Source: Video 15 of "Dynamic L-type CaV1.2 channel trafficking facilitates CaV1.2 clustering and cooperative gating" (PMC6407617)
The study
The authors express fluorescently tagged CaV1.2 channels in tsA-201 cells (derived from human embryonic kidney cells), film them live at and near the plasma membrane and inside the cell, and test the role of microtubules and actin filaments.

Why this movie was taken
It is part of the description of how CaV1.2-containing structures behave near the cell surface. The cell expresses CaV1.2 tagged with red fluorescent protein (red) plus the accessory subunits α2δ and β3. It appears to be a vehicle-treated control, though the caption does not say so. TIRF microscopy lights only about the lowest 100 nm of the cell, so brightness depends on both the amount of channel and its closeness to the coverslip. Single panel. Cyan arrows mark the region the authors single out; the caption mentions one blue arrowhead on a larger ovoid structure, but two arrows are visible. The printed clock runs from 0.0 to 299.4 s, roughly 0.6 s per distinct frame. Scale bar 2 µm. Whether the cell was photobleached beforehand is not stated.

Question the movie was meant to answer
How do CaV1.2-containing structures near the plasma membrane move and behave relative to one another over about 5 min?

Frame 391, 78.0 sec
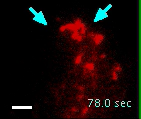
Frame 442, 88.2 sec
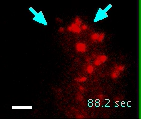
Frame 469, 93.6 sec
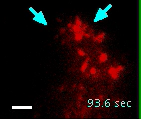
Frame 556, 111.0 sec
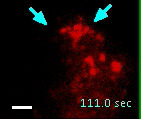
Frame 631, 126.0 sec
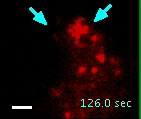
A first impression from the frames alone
A second docking site beside the tip is vacated and later reoccupied at almost the same spot. Seen: a separate CaV1.2 body sits beside the tip core in sheet frames from about 77 to 111 s. This site is mostly empty or only loosely occupied from about 136 to 240 s, with a body roughly 0.5 µm away at 170-188 s. A body is again at the original spot, within roughly 0.3 µm, at 256.8-265 s and 282-299.4 s. The notes treat the early flank pair and the late lateral body as unrelated. Inference: the address may belong to the cortex (an adhesion, a microtubule-capture patch or an actin pocket) rather than to one compartment. Established: cortical platforms near adhesions can capture microtubule ends and secretory carriers in other cells. Alternative: the narrowing cell edge simply forces bodies into the same corner.

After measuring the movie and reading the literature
Emptied channel spot refills, no oftener than chance
In one cell, a compartment carrying calcium channels sat beside the bright tip, the spot then stood empty for about a minute, and a new compartment pinched off nearby settled in the same place; but among this many moving bodies such refilled spots arise about as often by chance, so a special docking place is not shown.

What counts against the larger claim comes first. If a place beside the tip were special, places that empty and refill should be commoner than chance. Moving every track to a random position at the same depth from the cell edge, with broken tracks joined across 10-s gaps, gives on average 5.5 sites held 30 s, empty 40 s and held again; the movie has 5 (P 0.73), three of them inside the busy core. Shorter stays give 16 vs 12.1 (P 0.10). An earlier version also found no excess. Video 1 shows no significant excess; Video 11 does (16 vs 7.9, 0 of 30 simulations), though its bodies gather in a few lobes, which this null ignores. So the excess appears in 1 of 3 movies measured, and not in the one the claim comes from.

The observation itself, one site in one cell, is right. A body lies within 0.3 µm of the spot in 92% of frames at 65-115 s, in 22-24% at 115-165 s, in none at 180-250 s, and in 85-96% afterwards. Early and late local maps correlate 0.95, best at zero shift. Drift and repeated frames are excluded. A second flank spot also empties and refills, about 0.2 µm off.

The two occupants have different visible histories. The first comes together at 58-67 s from small bodies and a tubule along the flank, and from 115 s fades as signal moves toward the core. The second buds from a tongue of the core at 244-249 s, meets a small body from outside and stays. Calling this 'docking' goes beyond the images: nothing measures attachment.

The cause is untested. Crowded traffic in a narrow strip is the simplest account (about 50%). A persistent place remains possible (about 30%): the measured edge barely moves, and the stretch between the two flank spots is hardly used. The site's high occupancy for its edge depth loses weight because the pixel was chosen after viewing. Partial lifting of the flank is a minor rival, since its haze dips at 165-215 s.

The paper describes fusion and fission at ovoid 'hotspots', but what was read does not mention or plot a refilled empty spot (Figs 1, 4, 5, 6). Reused delivery sites are known, best by secretion near focal adhesions and Kv2.1/ER hubs. What is left is one well-resolved anecdote, worth a marker experiment only if cheap.

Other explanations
1) A persistent place (adhesion, microtubule capture, ER contact, actin pocket or membrane contour): about 30%. For: zero-shift match 0.95; two neighbouring flank spots refilled with a seldom-used gap between them; excess returns in Video 11. Against: no excess in this movie, none significant in Video 1, one hand-picked site, no marker.
2) Footprint lifting and re-settling in the TIRF field: about 10%. For: flank haze fell by roughly 40% at 165-215 s. Against: mid-cell haze, core and lobe did not fall then; the late body visibly leaves the core rather than re-brightening in place.
3) One body that slid into the core and came back: about 8% as the whole story. For: the early signal retreats to about (93,33). Against: the late body forms by pinching off a merged mass, so identity cannot be followed.
4) Drift, repeated frames or display: about 2%. Checks exclude them for position; displayed red saturates near 204, so brightness comparisons are limited.

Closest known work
Nearest opened: PMC6605799, secretion hotspots beside focal adhesions in HeLa cells, reached on preferred microtubule routes. Same: some places are reused. Differs: many cells, an adhesion marker, exocytosis scored; here one unmarked spot and parked compartments.
PMC5399970 (opened; review): LL5β/ELKS patches where Rab6 carriers stop and fuse.
PMC6380216 (opened; review): Kv2.1/ER-membrane junctions as channel delivery hubs, including HEK293 work. Its sources PMC3756922 and PMC3408418 were tried and are not open.
PMC6135870 (opened): CaV1.2 recycling; the passages retrieved report no reused spot.
PMC8609631, PMC6839919 (openings only): Kv2.1 organises L-type channels at ER junctions.
Left as new: one described sequence in which a bud of a CaV1.2 compartment settles where an earlier body had been.

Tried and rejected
Drift and duplicates: excluded. Continuous drift of one visible body back to the spot: not what the 0.6-s images at 244-250 s show. Strict edge-following: partial only. Whole-footprint lift: only the flank haze dips. Above-chance refilling in this movie: tested three ways; two field-wide return tests show no excess and the pixel-level occupancy excess does not survive the choice of pixel. Low-threshold cell outline: brightness-biased, replaced by half-plateau edge. Limits of the nulls: tracks are re-placed at equal edge depth in a time-averaged outline, without mutual avoidance, and the core is not held fixed.

